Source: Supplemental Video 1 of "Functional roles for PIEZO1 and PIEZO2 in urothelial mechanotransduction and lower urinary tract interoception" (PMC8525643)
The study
The authors make mice lacking the stretch-activated channels PIEZO1, PIEZO2 or both in the urothelium (the epithelium lining the bladder), and test urothelial responses to mechanical stimulation, ATP release and voiding.

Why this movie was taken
It is an example of the poking assay. Bladders of female mice were transduced in situ with an adenovirus encoding the calcium sensor GCAMP5G (green, brighter when intracellular calcium rises); 48 h later a sheet of urothelium was mounted and perfused at about 37 °C. A sealed, fire-polished glass pipette (tip about 1-3 µm) beside the apical surface of one umbrella cell (superficial urothelial cell) is driven 20 µm, held for 1 s and withdrawn. The legend says a red arrow indicates the target cell and the poke comes at about the 1.0 s mark. Genotype is not stated for this movie. Single fluorescence panel; the methods give one image every 185 ms, but playback speed is not stated and no clock is visible in the frames supplied. Scale bar 20 µm.

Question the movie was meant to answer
Does intracellular calcium change when one cell is poked, and if so in which cells, when and for how long?

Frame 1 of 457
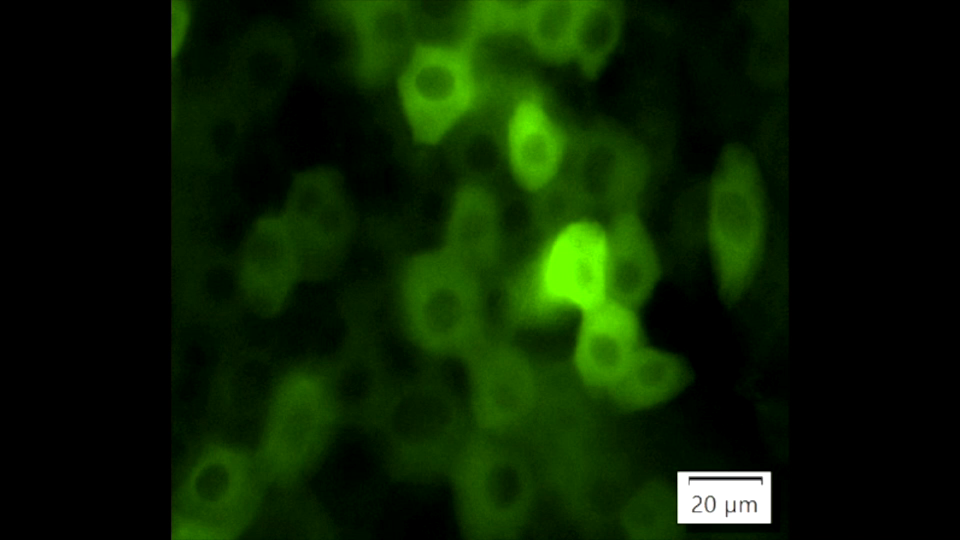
The urothelium is at rest here, a stretch-sensitive barrier about to be tested one cell at a time. It is layered: umbrella cells seal the surface facing the urine with tight junctions, over intermediate and basal cells. As the bladder fills, the lining is stretched. In other work, force opens PIEZO1 and PIEZO2, cation channels that let calcium in, and stretched urothelium releases ATP, which can act on purinergic receptors of neighbouring cells and on sensory nerves. The poke asks whether calcium rises in the target alone or also in cells around it, which would need a relay such as ATP or gap junctions.

GCAMP5G fills the cytoplasm of scattered cells, mostly 15-25 µm across, and most nuclei stand out as darker ovals, so the sensor mainly reports cytosolic calcium. The patchwork probably reflects uneven adenoviral transduction, so a dim cell is not necessarily a low-calcium cell, and silence from non-expressing cells would mean little. One cell is far brighter than the rest; heavy expression or already raised calcium could explain it, and a single frame cannot separate them. Neither pipette nor arrow is visible, so this is presumably the pre-poke baseline against which each cell's change must be judged.

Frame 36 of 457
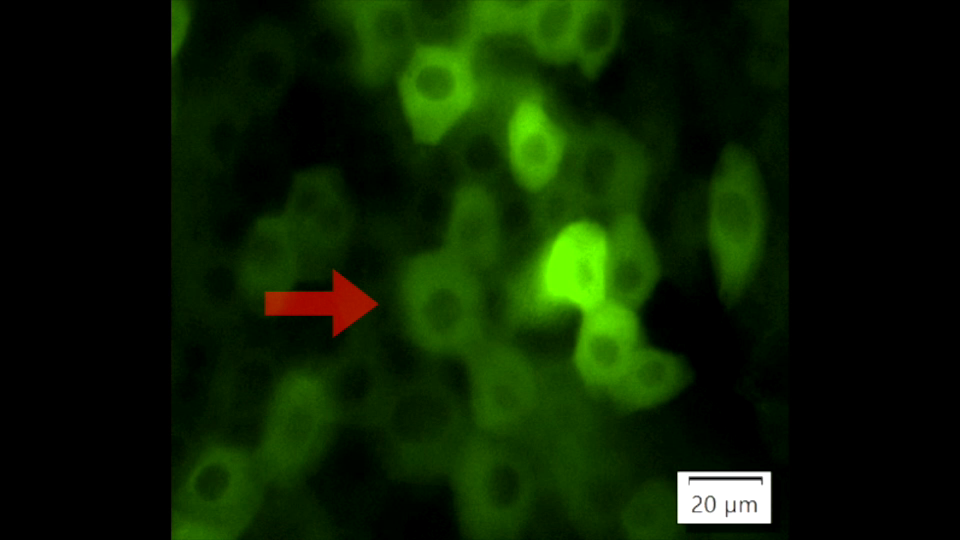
The urothelium is still at rest: no cell shows a calcium rise beyond flicker, so there is no sign yet of a response to the poke or of spontaneous activity at this sampling. The arrow that fades in is an annotation; it identifies the target as a moderately dim, single-nucleus cell about 20 µm across, touching labelled cells on two sides. Its low, even GCAMP5G signal leaves room for a calcium rise to show, and those neighbours could report any spread.

The brightest cell also holds steady, which argues against a brief spontaneous transient caught in the first frame; strong sensor expression or sustained high calcium both remain possible. The target is small for an umbrella cell, which in mouse is often several tens of micrometres wide, so its superficial position rests on the legend rather than on this image. With neither pipette nor indentation visible, the moment of contact cannot be placed here.

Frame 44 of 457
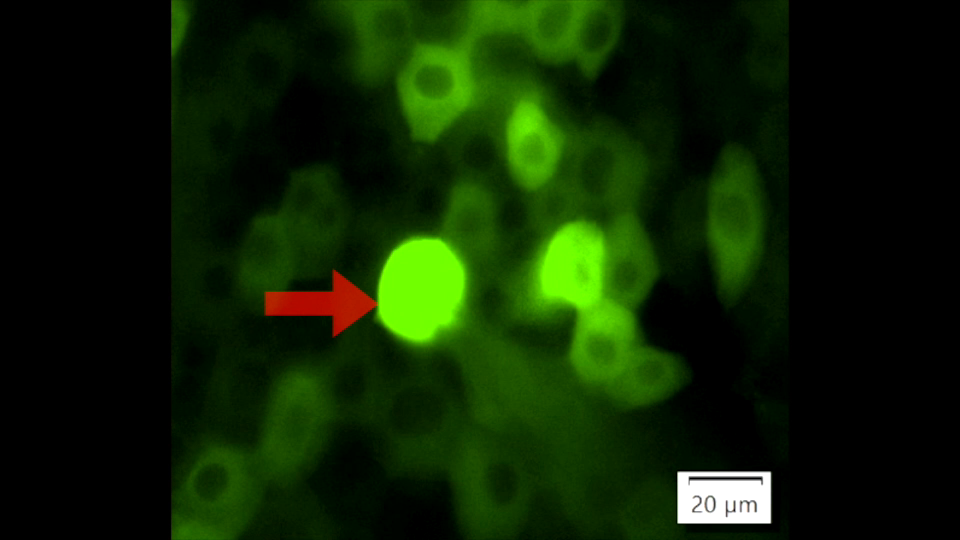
The poked cell floods with calcium while it is still being pushed. Its GCAMP5G signal jumps in one step as the pipette appears, a faint cone ending in dark streaks across the cell. The cell is displaced about 5 µm along the push, so contact falls between the last resting image and this step. The signal holds, then steps again until the whole cell, nucleus included, is saturated. The plateau is probably one acquired image repeated in playback, which would put the rise within a few hundred milliseconds. Saturation hides both its peak and any nuclear delay.

Such speed fits calcium entry through stretch-opened channels such as PIEZO1 or PIEZO2, perhaps amplified by store release, but a membrane tear could look the same, and the genotype is unstated.

No neighbour visibly brightens, including the labelled cell touching the target on the side away from the pipette. Any ATP or gap-junction relay has not yet produced a detectable rise; the pipette's haze obscures the other touching neighbour, making it a poor reporter for now.

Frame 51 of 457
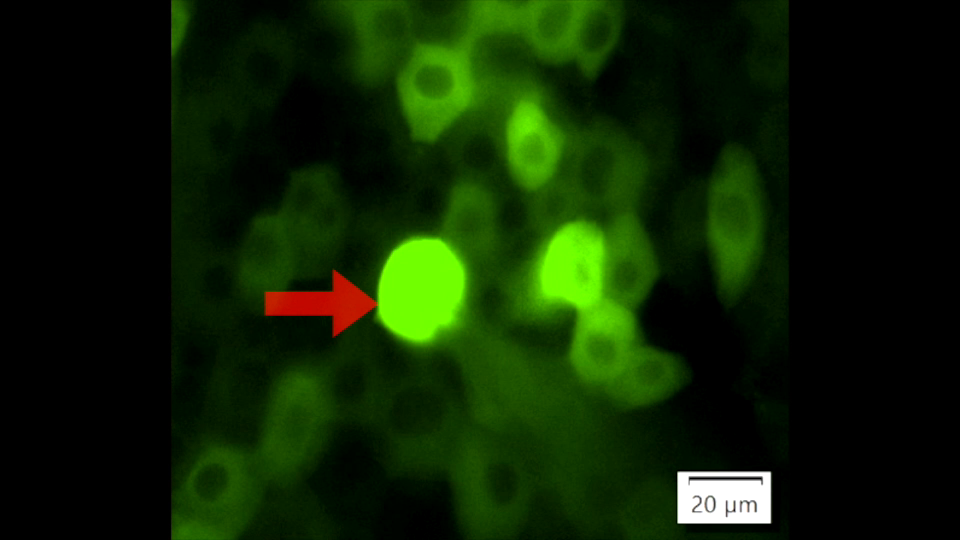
The poked cell does not visibly change, and this interval carries no new information about its calcium: the same acquired image is still being shown, about 0.2 s after contact. GCAMP5G is saturated throughout the cell and the pipette's hazy cone lies against it, so the cell is still being pushed. This hold therefore says nothing about whether calcium is climbing, level or beginning to fall, and it is not a sustained response.

The cell has a sharp outline, with no visible swelling, blebbing or plume of escaping sensor. That gives no support to a gross rupture this early, but a small tear remains possible and saturation would hide modest sensor loss.

The labelled neighbours show no clear rise at this moment, including the one touching the target away from the pipette. The detectable response is confined to the target; a slower ATP or gap-junction relay may simply not have had time to appear.

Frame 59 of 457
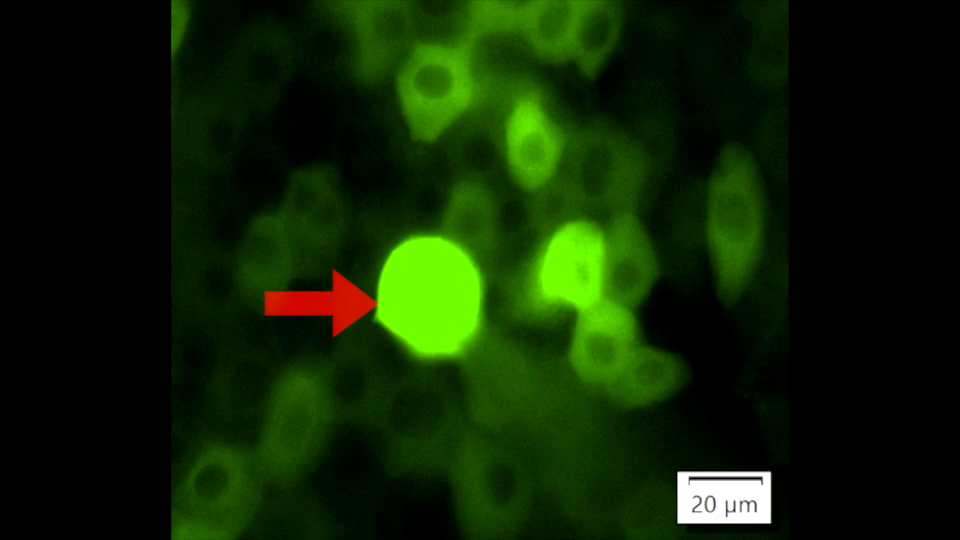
The poked cell's calcium signal is still building, most likely because calcium entry, store release or both continue under the pipette. The saturated GCAMP5G area widens in one step, holds, then extends slightly again, from about 23 to 28 µm across. It expands mainly toward the pipette, filling a notch there, while the opposite edge barely moves. Probably thin or pipette-shaded margins are now crossing the camera's limit as indicator signal rises, with glare enlarging the outline. Spreading or swelling of the cell cannot be excluded, so the earlier absence of swelling is less reassuring, although no bleb or plume appears.

The hold between steps lasts about seven frames, which supports repeated playback of each acquired image; the interval therefore spans only a few hundred milliseconds. The pipette's haze remains, so withdrawal is not evident. Neighbours away from that haze keep their baseline signal, still giving no evidence of a relay.

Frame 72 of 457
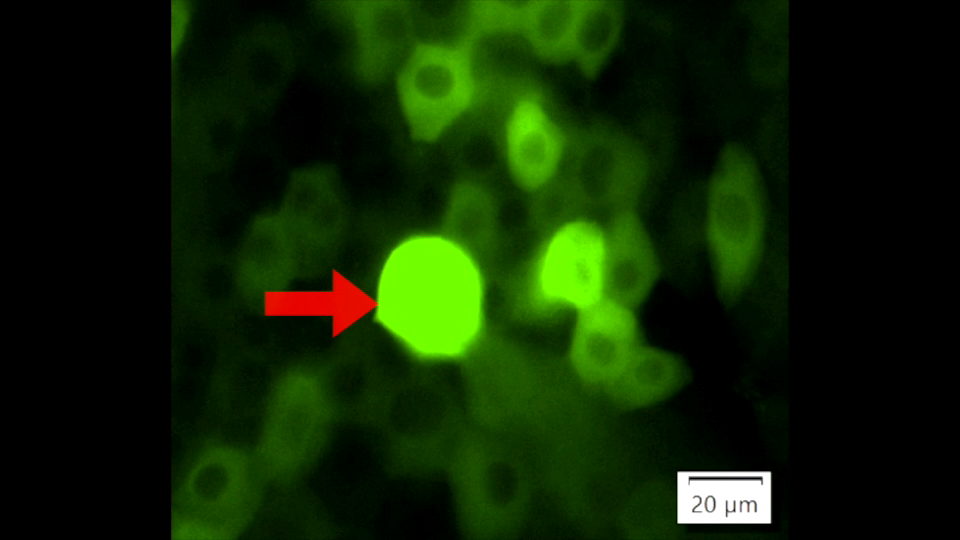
The poked cell stays flooded with calcium, but the rapid build-up at its margins has stopped. The saturated GCAMP5G outline stays at about 28 µm wide, with any growth under half a micrometre. Indicator signal at the edge has therefore probably levelled off, as if entry and store release were now roughly balanced by pumping, or the sensor were nearly fully bound. Saturation hides the interior, so a true calcium plateau cannot be claimed. The halt also makes progressive swelling less likely, and no bleb or plume appears.

The cell does not spring back and the haze beside it persists, so the pipette is still in place. The interval adds only one acquired image, about 0.7 s after contact if images come every 185 ms, which is still within the 1 s hold.

The touching neighbour away from the pipette stays dim, as do the other clearly visible labelled cells. In other epithelia intercellular calcium waves often take seconds to spread, so this silence argues only against a very fast relay.

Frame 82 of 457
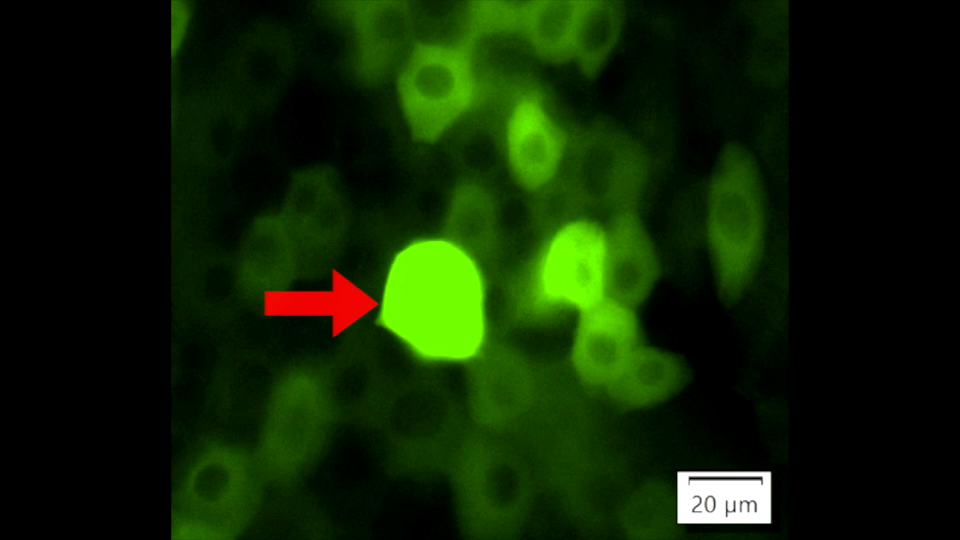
The pipette withdraws from the poked cell, but the cell's calcium remains high. The hazy cone beside the cell thins in one acquired image and is gone in the next, and the cell relaxes about 1.3 µm back toward the pipette's side in the same two steps. The later step also carries the edge away from the pipette inward, so this is recoil rather than swelling. Six acquired images separate contact from withdrawal, or 1.1 s at 185 ms each, which matches the stated 1 s hold and supports that timing.

GCAMP5G stays saturated across the cell, with only slight change in area. Even if PIEZO channels close as tension falls, pumps need time to clear calcium and the sensor time to release it; continuing store release or a small tear could also sustain the signal.

The touching neighbour beneath the haze reappears with a dim cytoplasm and darker nucleus. Its growing clarity comes from uncovering, since its signal is back at the resting level. The other labelled neighbours also stay near baseline, so the detectable response remains confined to the target.

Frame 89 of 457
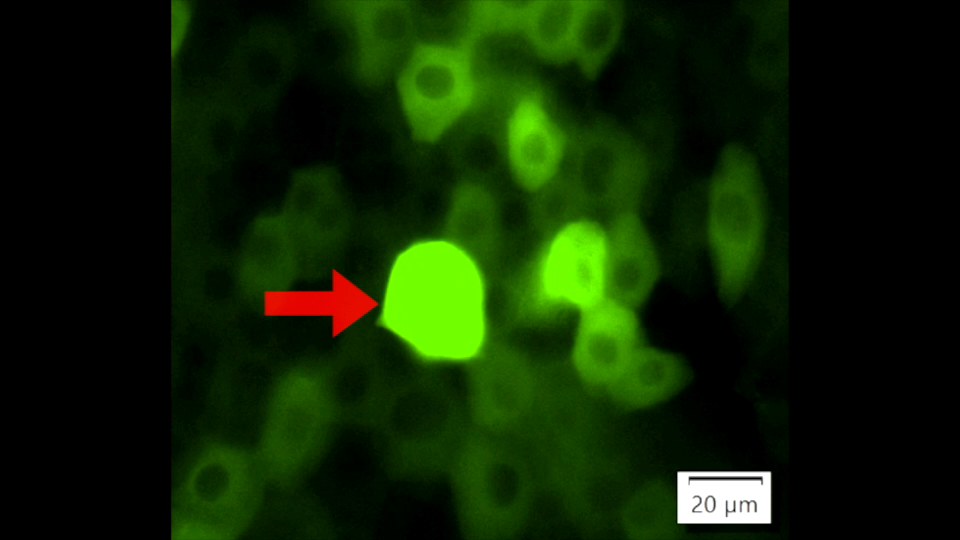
The poked cell holds its calcium load with no visible recovery, although the pipette has already left. GCAMP5G remains saturated from edge to edge, and the bright outline changes by less than about half a micrometre, within what a slight shift or edge glare could produce. The brief recoil has therefore nearly stopped. This interval adds only one acquired image, which is too little time for pumps to return calcium to rest or for the sensor to report it. Lingering entry, store release or a small tear therefore still cannot be told apart.

The steady outline, with no bleb or plume, again gives no support to progressive swelling or gross rupture. The touching neighbours are both readable and stay dim with their nuclei still darker, so no relay by ATP or gap junctions is detectable yet. Their clear view makes them better reporters from here on if a slower wave does follow.

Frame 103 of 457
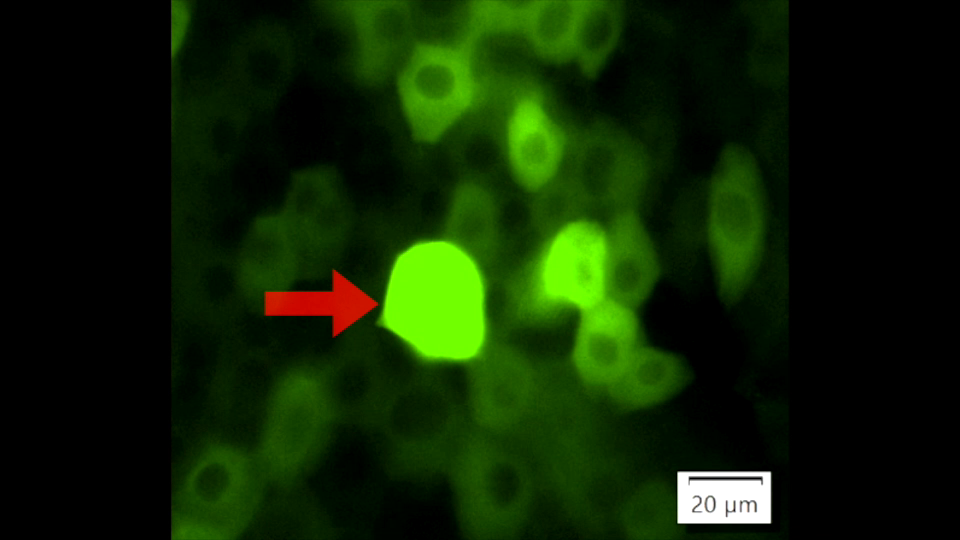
The poked cell visibly did not change. GCAMP5G stays saturated from edge to edge, with no further clear recoil, swelling, bleb or plume. If images come every 185 ms, roughly 1.5 s have passed since contact and about 0.4 s since the pipette left, so the calcium signal is outlasting the push.

In transfected cells PIEZO currents inactivate in milliseconds, with time constants near 12 ms for PIEZO1 and 3 ms for PIEZO2 [PMC6349400]. Continued opening of these channels is therefore an unlikely sole cause. Slow clearance of a large load, store release or a small leak could each keep calcium high, and slow unbinding from the sensor may lengthen the signal. Saturation would hide an early decline.

Both touching neighbours, now in clear view, remain dim with darker nuclei, and the distant labelled cells also hold their levels. Any ATP or gap-junction relay still has no detectable calcium effect, though a slower wave remains possible.

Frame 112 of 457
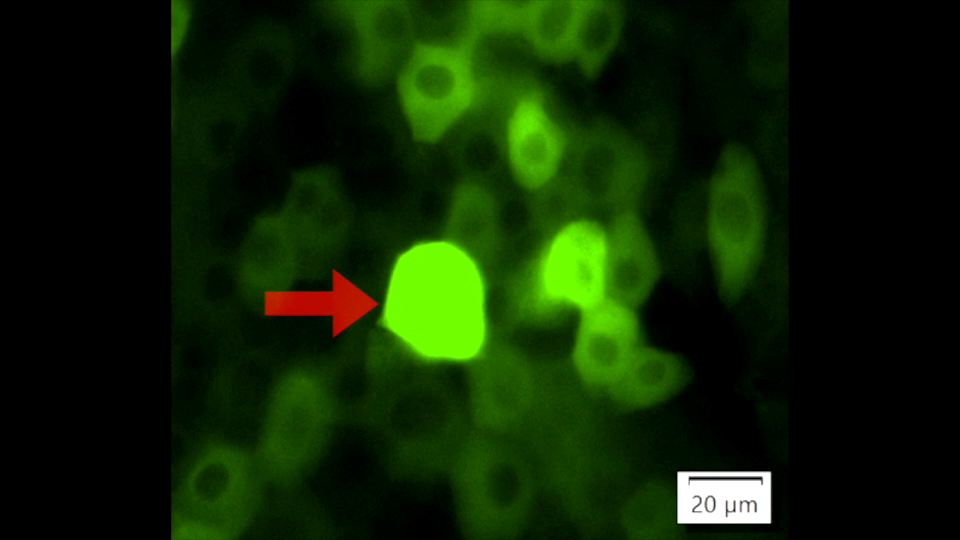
The poked cell remains loaded with calcium, but something new now appears at its border. A faint patch of GCAMP5G signal, roughly 10 µm across with a fairly sharp outer edge, emerges beside the corner nearest the arrow tip. It is barely detectable in one acquired image and clear in the next, so it arose about 1.7 to 1.9 s after contact if images come every 185 ms, and well after the pipette left.

The patch could be a weakly expressing neighbour starting to raise calcium, which would be the first hint of a relay by ATP or gap junctions. It could equally be a thin bleb pushed out of the poked cell, with sensor-filled cytoplasm entering it. Its defined edge argues against a freely diffusing plume of leaked sensor. Whether it retracts, grows or fills a cell outline around a dark nucleus should help separate these.

The target stays saturated with its outline unchanged, and the previously readable touching neighbours stay dim, so no broad wave is evident.

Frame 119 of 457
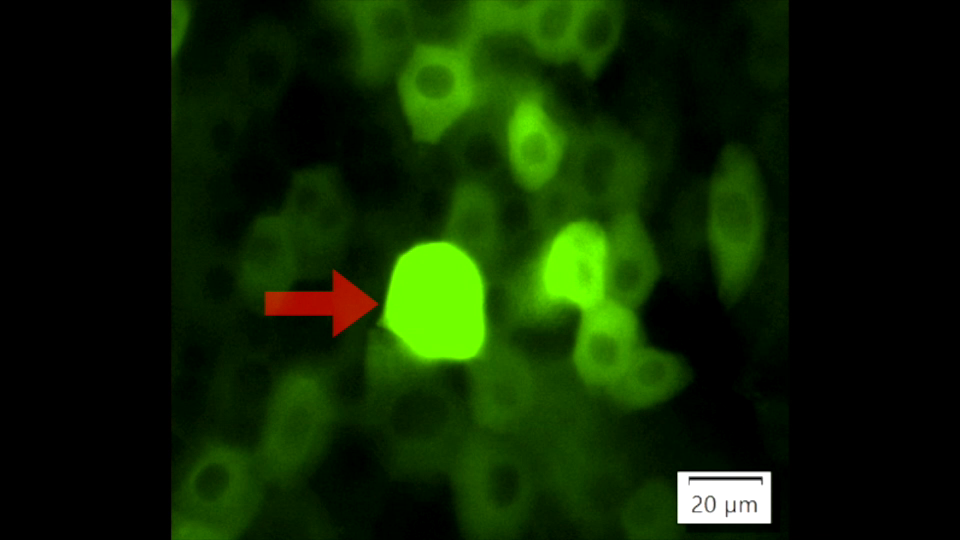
The border response is strengthening, and it now looks slightly more like calcium rising in an adjoining cell than a bleb leaving the poked one. The faint patch holds for about seven frames, then brightens in a single step, consistent with one new acquired image about 2 s after contact. Its sharp far edge stays in place while GCAMP5G signal increases inside it and along the target's border. A growing bleb would more likely push that edge outward.

The signal is strongest beside the target and fades away from it, as expected if calcium or a messenger such as IP3 entered through gap junctions, or ATP acted near its source. A bleb filling with sensor, or a thin flap of the target itself, could give the same gradient. A dark oval that may be a nucleus lies just beyond the patch, but the signal does not yet reach it, so it does not identify the patch as a separate cell.

The target remains saturated, and the previously readable neighbours stay dim, so any spread is local and one-sided so far.

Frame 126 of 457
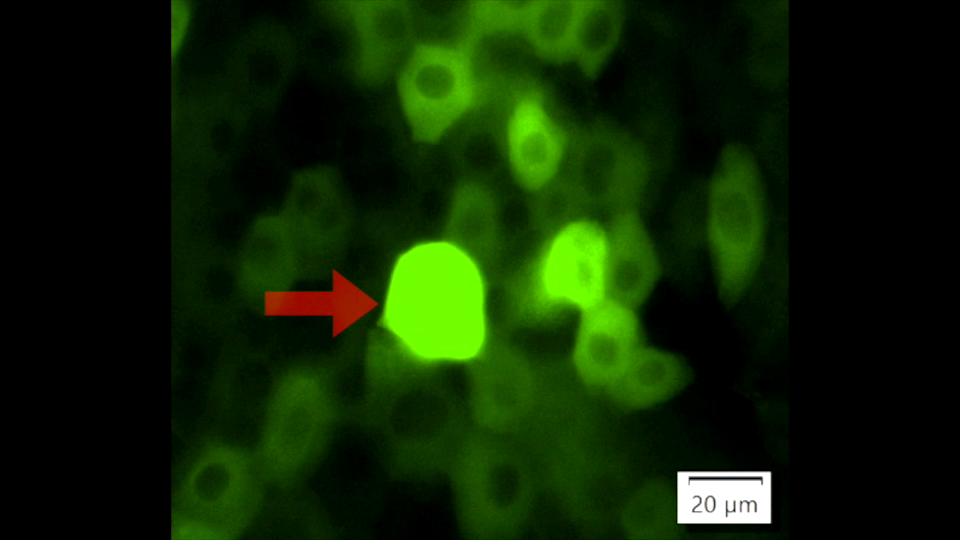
The urothelium does not visibly change because no new acquired image falls in this interval; the one from about 2 s after contact is still being shown. The poked cell is saturated with the same outline, and the faint patch beside it has the same GCAMP5G signal and far edge. The hold therefore says nothing about whether the calcium rise has stopped.

The choice between an adjoining cell and a bleb or thin flap of the target stays where it was, because a fixed edge within one image cannot count as fresh evidence. The dark oval beyond the patch has yet to be outlined by signal, which would settle it. The readable touching neighbours and the labelled cells farther away are at baseline in this image. Any relay by ATP or gap junctions is therefore still limited to this one possible contact.

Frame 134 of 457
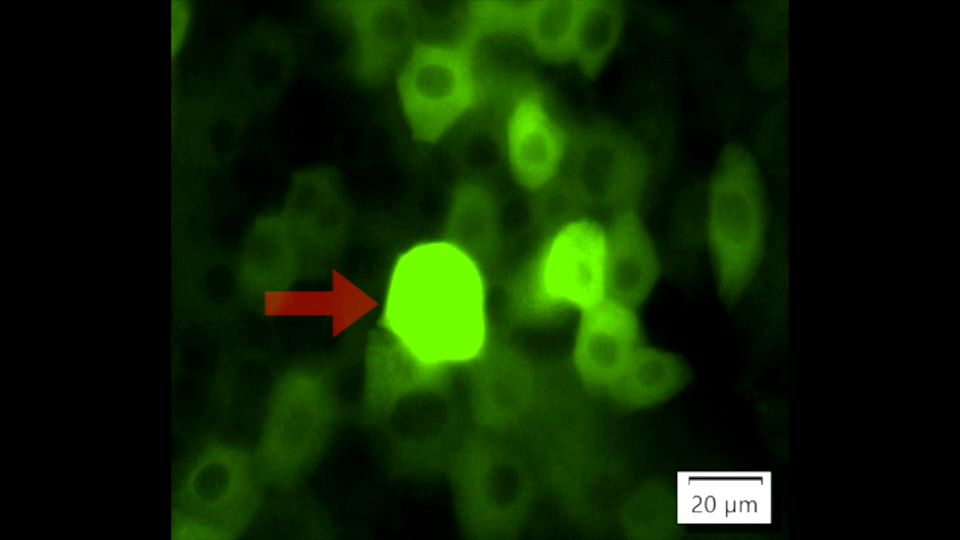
Calcium is probably now rising in a cell next to the poked one, spreading inward from their shared border. GCAMP5G brightens in two steps, most strongly along that border, and the labelled area extends beneath the target to the edge of the dark oval, about 15 µm across. The oval stays dark as the signal reaches it, as expected of a nucleus in a weakly expressing cell.

A bleb would be expected to push outward, yet the outer side edge stays fixed, so a neighbour is now the better reading. Glare from the target could still add to the brightest part of the border.

The far side of the oval remains dim, so the rise is still graded at roughly 2.5 s after contact. Messenger passing through gap junctions or ATP acting locally would both fit. The target stays saturated, and the other touching neighbours show no clear rise, so the spread remains one-sided.

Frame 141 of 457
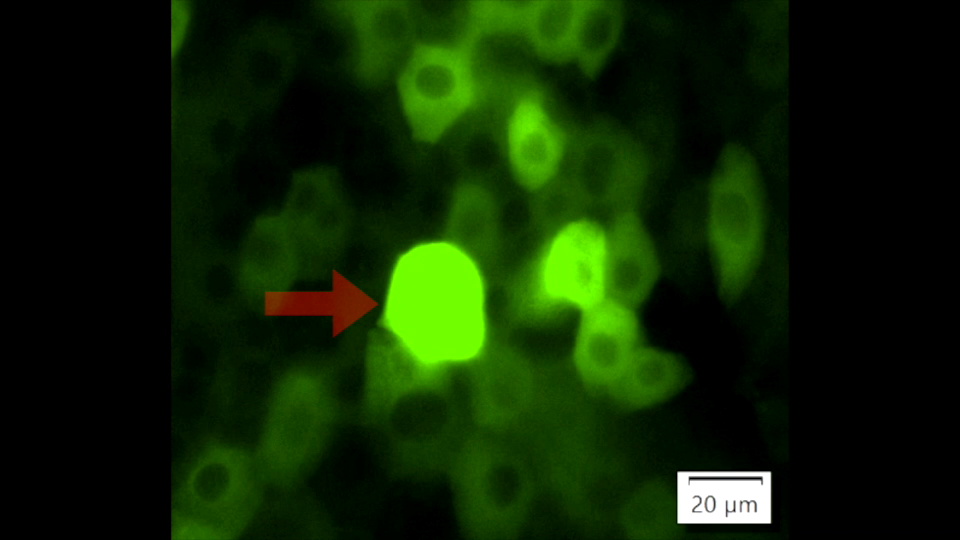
The urothelium does not visibly change because no new acquired image falls in this interval; the one from about 2.4 s after contact is still being shown. The poked cell is saturated within the same outline, and the probable responding neighbour has the same graded GCAMP5G signal, strongest along the shared border and still dim on the far side of its dark nucleus. The pause therefore cannot show whether calcium has stopped spreading in that cell.

The gradient itself would fit calcium or IP3 entering through gap junctions, or ATP acting mostly on the nearest membrane, with buffering and pumping slowing its advance. Glare from the target could contribute close to the border. The other touching neighbours and the pair of weakly labelled cells on the arrow side are at baseline in this image, so no wider wave is detectable yet.

